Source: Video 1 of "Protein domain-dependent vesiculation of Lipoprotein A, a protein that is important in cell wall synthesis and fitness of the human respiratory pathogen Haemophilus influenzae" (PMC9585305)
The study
The authors examine how proteins are distributed between the cell envelope and the outer membrane vesicles of this Gram-negative respiratory pathogen, focusing on LpoA, an activator of peptidoglycan synthesis. They image live bacteria carrying fluorescent fusion proteins.

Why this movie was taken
To follow full-length LpoA over time in living bacteria; strains with shortened LpoA were also studied. Strain Rd makes LpoA(1-576)-mNeonGreen (green) from an IPTG-induced plasmid and P4-mCherry (red), an outer membrane lipoprotein used as membrane marker, from the chromosome. Cells from overnight plates were put on agarose pads of defined medium with 100 µM IPTG at 37 °C. Left panel: green/red overlay; right panel: phase contrast of the same field. 100x objective, one image every 10 min; each appears about twice in the file. The printed clock runs from about -2 h 50 min to +1 h 10 min; what its zero marks is not stated. Scale bar 1 µm.

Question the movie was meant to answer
Where are the LpoA and P4 signals, in and around the cells, and does either distribution change over time?

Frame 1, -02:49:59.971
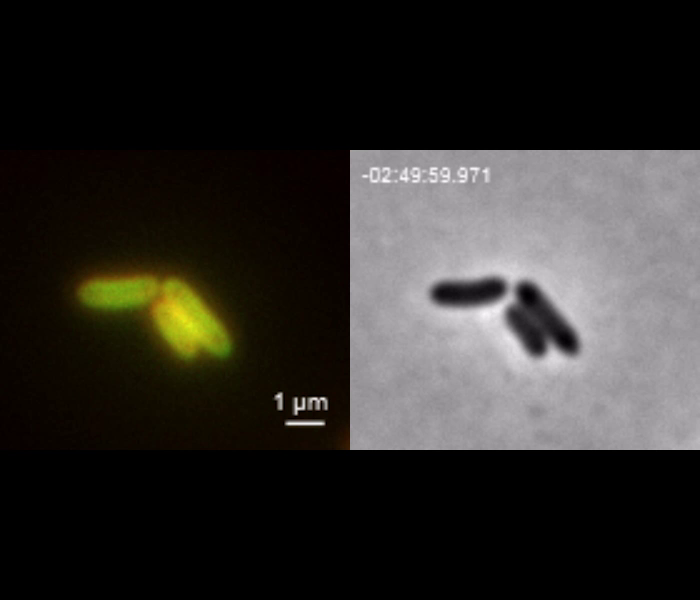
Three Haemophilus influenzae rods sit on the pad at the start of the recording, each wrapped in a Gram-negative envelope: inner membrane, thin peptidoglycan wall in the periplasm, and outer membrane. LpoA is anchored in the outer membrane by its lipid. In E. coli it is long enough to reach inward through the wall and stimulate the synthase PBP1A (PMC4111904), so new peptidoglycan can be inserted; H. influenzae LpoA probably works the same way. P4 is also an outer membrane lipoprotein, but here it serves as a membrane marker. The outer membrane can bud off as vesicles, and the experiment asks whether LpoA leaves with them, as P4 might, or stays with the cell.

The cells look intact, uniformly phase-dark and about 1.5 to 2.2 µm long, with no clear division constriction. LpoA-mNeonGreen is already present along their whole length, with no obvious focus at midcell or poles. P4-mCherry contributes relatively more in the shortest cell, so the two proteins' ratio differs between cells, perhaps through uneven plasmid expression; its excess along one margin of each rod comes from a small offset between the two channels. The brighter zone where two rods touch probably sums two neighbouring envelopes. At this resolution the envelope layers cannot be separated, and no distinct vesicle-like spots surround the cells.

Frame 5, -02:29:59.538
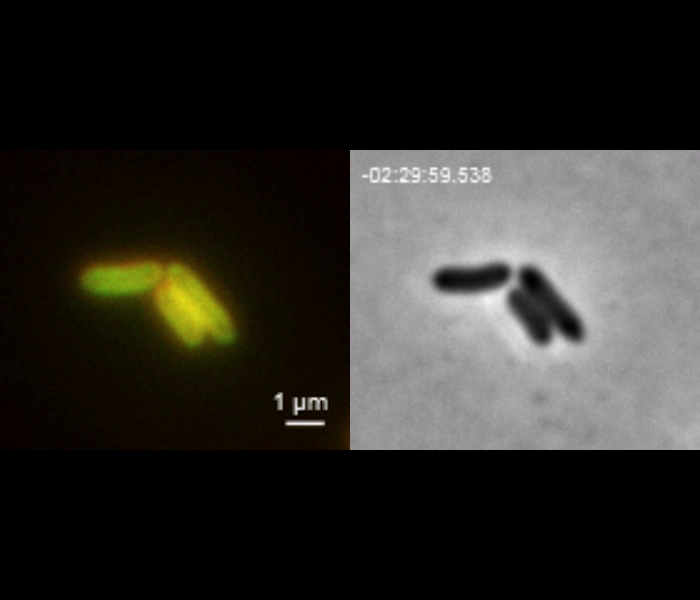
The three rods are elongating slowly. Over 20 minutes the horizontal rod and the longer paired cell each lengthen by about 4% at unchanged width, a pace that would need hours to double them and far slower than the sub-hour doubling usual for *H. influenzae* in rich medium. No division constriction appears. The cells came from overnight plates and are probably still rebuilding ribosomes and metabolism in the defined medium, so only a little new wall is being inserted. They remain evenly phase-dark, so there is no sign of lysis.

LpoA-mNeonGreen still spans each cell without a lasting focus at midcell or the poles, and P4-mCherry keeps the same even coverage. That stability fits a small, distributed addition of envelope, although balanced synthesis and turnover would look the same. The horizontal rod keeps its higher LpoA-to-P4 ratio, so the difference between cells persists. Neither protein forms distinct spots outside the cells, so vesicle release is not detectable.

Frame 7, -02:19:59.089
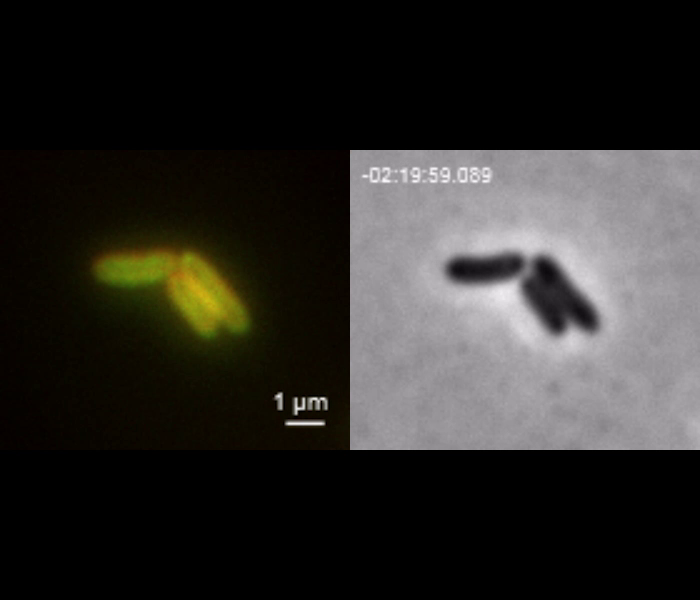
The three rods continue to elongate only slowly: the horizontal one gains at most 2% in ten minutes and is now about 5% longer than at the start, while the paired cells change too little to separate from the slightly softer focus. None constricts, and all stay phase-dark, so their envelopes still appear intact. They are probably still rebuilding biosynthetic capacity, with little new wall for LpoA to promote.

Both lipoproteins look dimmer than ten minutes ago, LpoA-mNeonGreen slightly more than P4-mCherry. The shared drop points mainly to focus, and mNeonGreen bleaching could add the rest, so it does not show LpoA loss. Both signals now follow the paired cells' outlines more clearly, as expected for outer membrane proteins, and LpoA forms no strong focus at midcell or the poles. The horizontal rod still carries the highest LpoA-to-P4 ratio. No separate vesicle-like spots are visible.

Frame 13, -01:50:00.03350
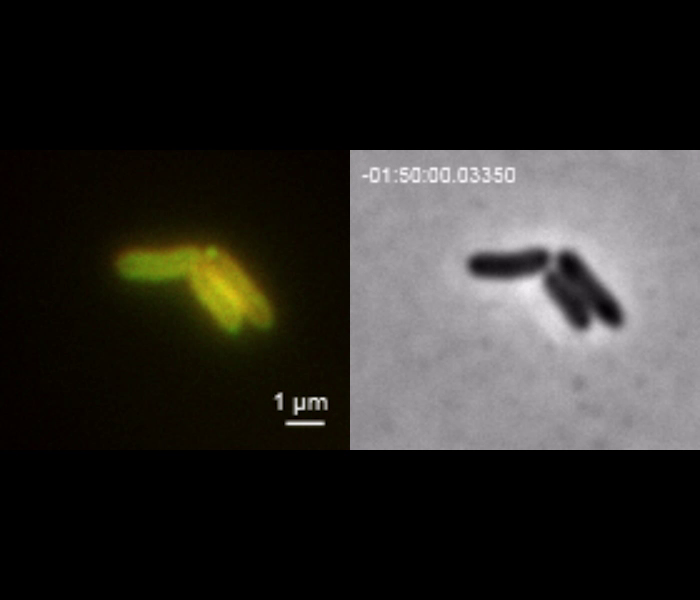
The rods keep elongating slowly. Over 30 minutes the horizontal rod lengthens by about 4%, from roughly 1.96 to 2.04 µm, and is now about a tenth longer than at the start; the longer paired cell gains under 2%. No cell constricts, and all stay phase-dark. They probably insert new wall slowly, with LpoA's partner synthase either short of precursor or not yet in demand.

LpoA-mNeonGreen and P4-mCherry still cover the whole envelope. Their balance rises and falls between time points with focus, but beneath this the longer paired cell has lost about a fifth of its LpoA relative to P4 since the start. The horizontal rod has changed much less and still has the highest LpoA-to-P4 ratio. Slower LpoA synthesis, turnover or bleaching could contribute.

One small LpoA-rich spot now stands out at the pole of the longer paired cell, beside the junction of the three rods. It was fainter at the previous time points in this interval, so it could be a local patch or a nascent bleb, but channel misalignment also exaggerates LpoA at poles. It remains attached, so it is not evidence of vesicle release.

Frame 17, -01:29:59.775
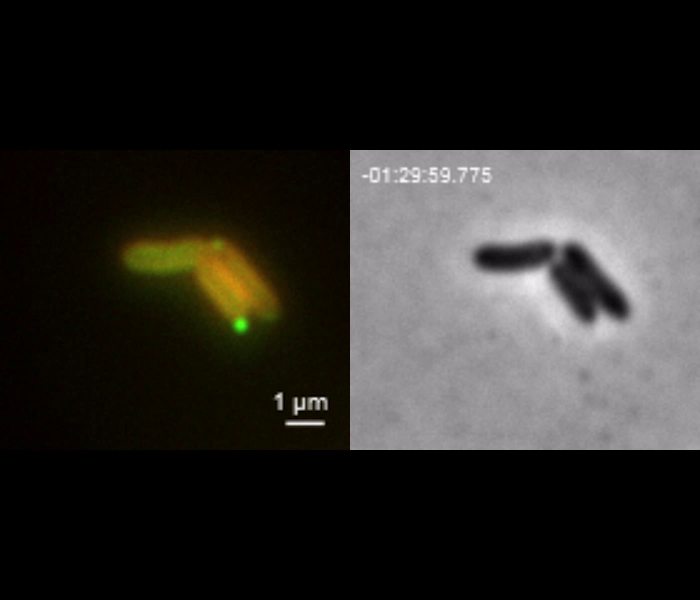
The shorter paired cell has gathered LpoA into a compact focus at its free pole. The spot is faint 10 minutes into this interval and strikingly bright by 20, with no comparable P4 signal, and it sits at or just beyond the phase-dark tip. Channel misalignment cannot explain such intensity. An LpoA-rich outer membrane bud or attached vesicle would fit, with P4 largely left out, but so would a polar cluster or aggregate of the induced fusion protein. The spot is diffraction-limited and still touches the cell, so release is not shown.

As the focus appears, the body of the shorter paired cell loses about a fifth of its LpoA, mostly in the last ten minutes, while its P4 holds steady. The horizontal rod loses only about half as much, so bleaching or display scaling alone does not account for the drop; some LpoA has probably moved into the focus. The longer paired cell also dims without forming a bright focus, however, so other losses contribute. The earlier spot by the junction persists but is no brighter, so it has not developed similarly.

None of the rods measurably elongates in this interval, constricts or loses phase density, so the focus formed without visible division or lysis.

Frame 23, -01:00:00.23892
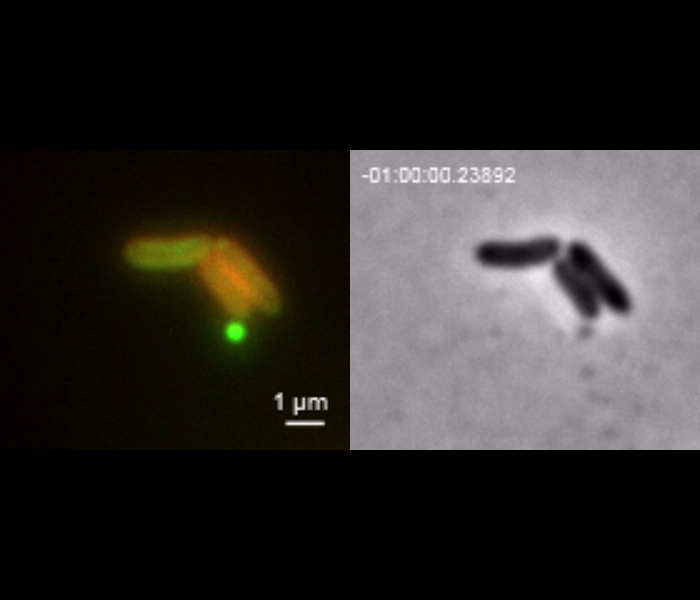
The shorter paired cell extrudes an LpoA-rich bleb from its free pole. The pole first tapers into a small phase-dark point, which extends over the next ten minutes. By the end a faint grey body about 0.3 µm wide lies beyond a visible gap. The LpoA-mNeonGreen focus brightens and moves outward by about 0.35 µm, more than half of it in the last ten minutes, to coincide with this body, which weakens the alternative of a cluster inside the cell. A thin membrane tether could be unresolved, and an extruded aggregate is not excluded.

P4-mCherry follows too: its signal extends into the tapering tip and ends as a weaker spot at the body, with a dip between the two. It is stronger relative to LpoA than at the focus half an hour ago, so the bleb probably carries some P4, although bleed-through from the saturated LpoA signal is not excluded. An outer membrane bleb strongly enriched in LpoA fits best. In E. coli, blebbing is favoured where the membrane lacks links to the wall (PMC12448975); something similar may act here.

The longer paired cell abruptly shortens by about 0.2 µm early in this interval, as the neighbouring pole tapers, and only partly recovers. Loss of turgor could do this, as could a tilt out of the focal plane. All cells stay phase-dark, arguing against gross lysis, and none constricts, so the bleb is not tied to visible division.

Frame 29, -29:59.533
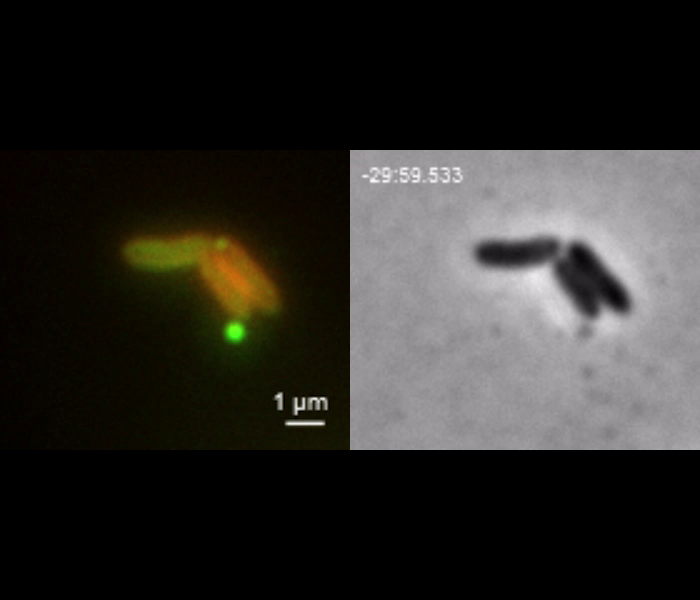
The LpoA-rich body has stopped growing and moving. For 30 minutes it stays the same distance beyond the shorter paired cell's free pole, with the phase-visible gap unchanged, so its outward movement was a brief episode rather than continuous budding. A free particle about 0.3 µm wide would diffuse away within seconds in liquid, so this one is probably trapped against the agarose or held by an unresolved membrane tether; its stillness does not distinguish these. It remains intensely LpoA-mNeonGreen positive, saturated in this display, which could hide small gains or losses. A weaker spot of P4-mCherry signal stays with it at every time point, so the body probably holds both lipoproteins with LpoA strongly enriched, unless bleed-through supplies that signal.

The parent pole forms no second focus, and LpoA still covers all three cells. The small LpoA spot beside the junction fades and returns, most likely with focus, and has not separated.

None of the rods clearly elongates in this interval or constricts. The horizontal rod gained about a tenth in length during the first hour of the recording and little since, so growth has nearly stopped, perhaps because of light, medium or fusion expression. The cells stay phase-dark, so there is no sign of lysis.

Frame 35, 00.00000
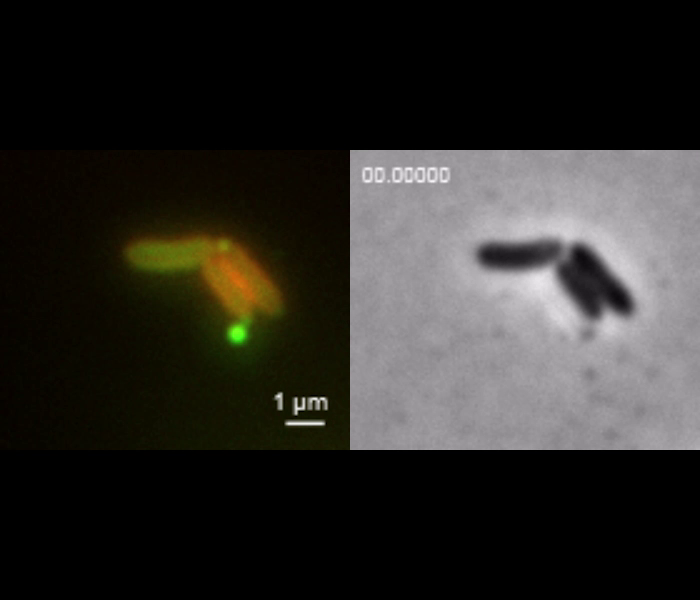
The parent cell and the body beyond its pole remain in a stable arrangement for another 30 minutes, an hour in all. The LpoA-rich body keeps its size, its distance from the free pole and the weaker P4-mCherry signal that coincides with it. It fades in phase 10 minutes in and returns as the cells sharpen, so this was focus, not lysis or loss of the body. A membrane-bounded vesicle or a stable aggregate would both persist like this, but P4 in the body, if it is not bleed-through, would favour membrane.

The one possible change comes at the end: a faint patch of LpoA-mNeonGreen appears at the parent's pole, on the side facing the body. It could be LpoA beginning to collect again at the same site, or a remaining membrane connection coming into focus. It is seen at only one time point, so it is not yet evidence of either.

The small spot beside the junction stays attached. No rod measurably elongates or constricts, consistent with growth having nearly stopped.

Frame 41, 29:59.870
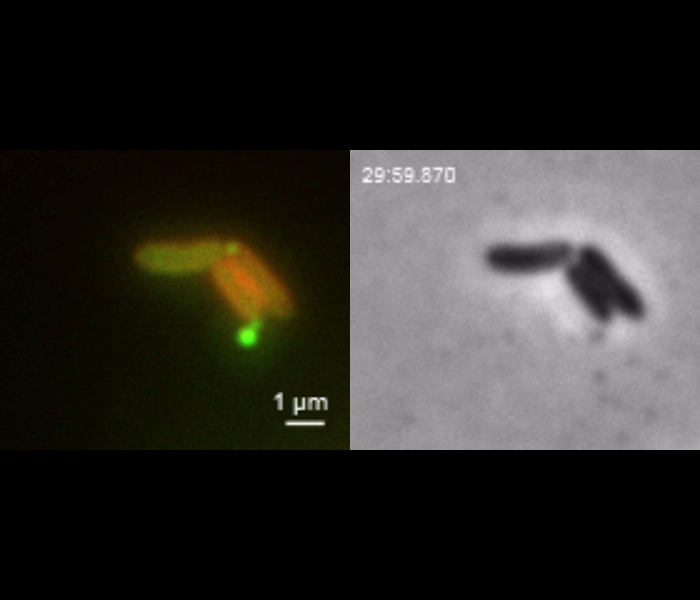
The shorter paired cell again concentrates LpoA at the pole that produced the bleb. The patch is present at every time point of this half hour and is brightest now, so it is not a one-off focus effect. It sits at the cell tip, roughly 0.35 µm from the centre of the LpoA-rich body, and nearly bridges the two. P4-mCherry signal in the gap rises slightly with it, and the body keeps its own weaker P4 spot. A second bud may be starting where the envelope is locally weak, or a membrane neck still joining the body to the cell may have filled with LpoA. A faint grey link in phase at some time points favours a neck, so release of the body is not established.

The body moves with its parent as the field drifts, as a tethered or agarose-trapped structure would. The LpoA spot beside the junction brightens at 20 minutes and fades again, so it shows no trend. The rods do not measurably elongate or constrict and stay phase-dark, so LpoA gathers here without visible growth or lysis.

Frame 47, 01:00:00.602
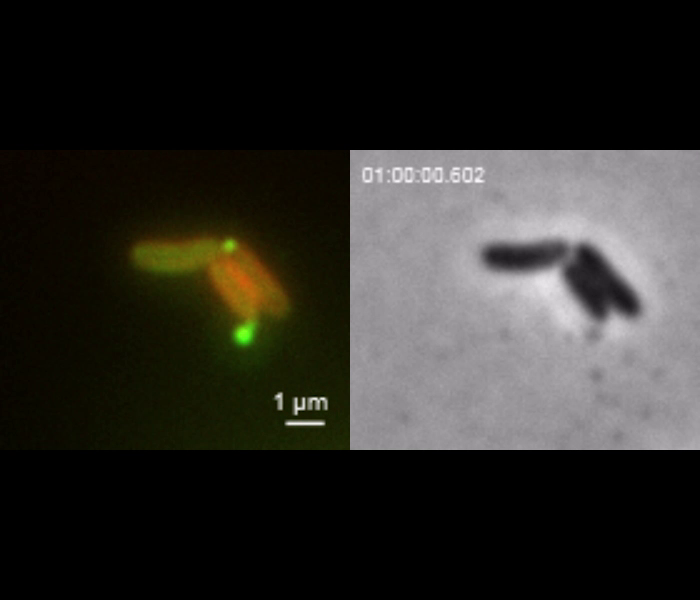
A second LpoA-rich site may now be developing beside the junction of the three rods. The small spot there is weak at 40 minutes, brighter at 50, and brightest and most compact at one hour, while LpoA over the cell bodies hardly changes. That difference argues against a general exposure change, but this spot has brightened and faded before, so one more rise is not yet a trend. It shows no matching P4-mCherry and no separate body in phase, and it stays in place. It could be a local cluster or an early bud, and with two poles so close its parent cell is uncertain.

At the shorter paired cell's free pole, LpoA still links the tip to the body. The two signals are now less clearly separated, which fits a persistent membrane neck better than a second bud growing outward, although blur could merge them. The rods neither elongate measurably, constrict nor lose phase density, so LpoA stays concentrated at these sites without visible growth or lysis.

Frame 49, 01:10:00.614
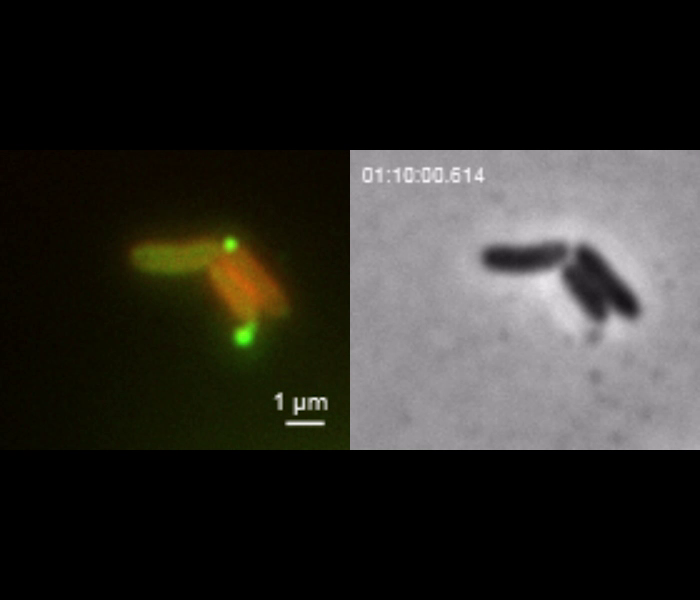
LpoA continues to concentrate beside the junction of the three rods, and the spot is now clearly brighter than ten minutes ago, its third successive rise. LpoA over the cell bodies does not brighten with it, so local accumulation is now more likely than the earlier flicker. The paired cells are slightly sharper in phase, however, so focus may add to the gain. The spot has also shifted outward by roughly 0.07 µm and sits at or just beyond the tip of the longer paired cell, without a clear P4-mCherry match or a separate phase body. It resembles the early focus at the shorter cell's free pole, before the body appeared there, but could still be a cluster rather than a bud.

At that free pole, LpoA still bridges the tip and the body, again consistent with a neck. Over the movie, LpoA shifts from fairly even coverage towards two polar sites, while P4 stays spread over the envelopes and adds only a weaker spot at the body. The cells neither constrict nor lyse, and most of the small elongation came in the first hour, before either site was bright, so this redistribution proceeds with little visible growth, and complete vesicle release remains unproven.

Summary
Three *H. influenzae* rods carry LpoA and P4 as lipoproteins in the outer membrane. From work in E. coli, LpoA reaches inward through the wall to activate peptidoglycan synthesis (PMC4111904). At -2:50 both proteins cover the cells. By -1:30 the shorter paired cell has gathered LpoA-mNeonGreen into a bright focus at its free pole. The focus then moves outward by about 0.35 µm and by -1:00 coincides with a phase-visible body about 0.3 µm wide beyond the tip, where a weaker P4-mCherry spot is also present. The body persists to the end. From 0:00 LpoA also appears at the parent tip and later bridges tip and body, suggesting a membrane neck that may have been unresolved earlier. A second LpoA site, at the longer paired cell's tip near the junction, flickers for hours, then brightens from +0:40 to +1:10.

No cell divides or lyses. The horizontal rod lengthens by about a tenth, mostly in the first hour, then almost stops. The longer paired cell gains about 6%, abruptly loses about 0.2 µm between -1:30 and -1:20, and ends near its starting length.

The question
The movie answers it partly. LpoA changes clearly, from fairly even coverage (-2:50) to intense polar accumulation (-1:30), a body outside the cell outline (-1:00), and a second bright site (+1:10). P4 stays spread over the cells and changes much less: its only distinct spot is a weak one at the body, easily hidden by LpoA in the overlay. This supports strong LpoA enrichment in a vesicle-like structure that probably also contains some P4, although bleed-through from the saturated LpoA signal is not excluded. It does not prove a free outer membrane vesicle: the possible neck (+0:30 to +1:10) argues against complete release, and an extruded aggregate remains possible. With three cells, induced LpoA and no shortened LpoA, neither the frequency nor the responsible region can be judged.

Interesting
First, the polar body contains abundant LpoA but only a weak P4 signal, and the early focus and the second site show almost none. The cell may sort lipoproteins during budding, or induced LpoA may self-associate and carry a little membrane with it; I am moderately confident of the enrichment, less of sorting or of P4's presence. Unsaturated separate-channel images, single-colour strains to measure bleed-through, native-level expression and a swapped-fluorophore control would test this.

Second, the body stays near its pole for over two hours, with LpoA later bridging the gap. Budding may stall before scission, leaving a continuous membrane; this is tentative. Photobleaching the body and watching for recovery, plus cryo-electron tomography, could show whether it is connected and membrane-bounded.

Third, the paired cells lose LpoA relative to P4 by roughly 40-50%, the horizontal rod, which forms no bright focus, by only about 15%. In the shorter cell the steepest loss coincides with the focus appearing, so LpoA may drain into polar sites, but the longer cell's ratio had fallen before its spot brightened, so reduced synthesis, turnover or bleaching may contribute. My confidence is low. Calibrated intensities, pulse-labelled LpoA and varied light doses across many cells would separate these explanations.

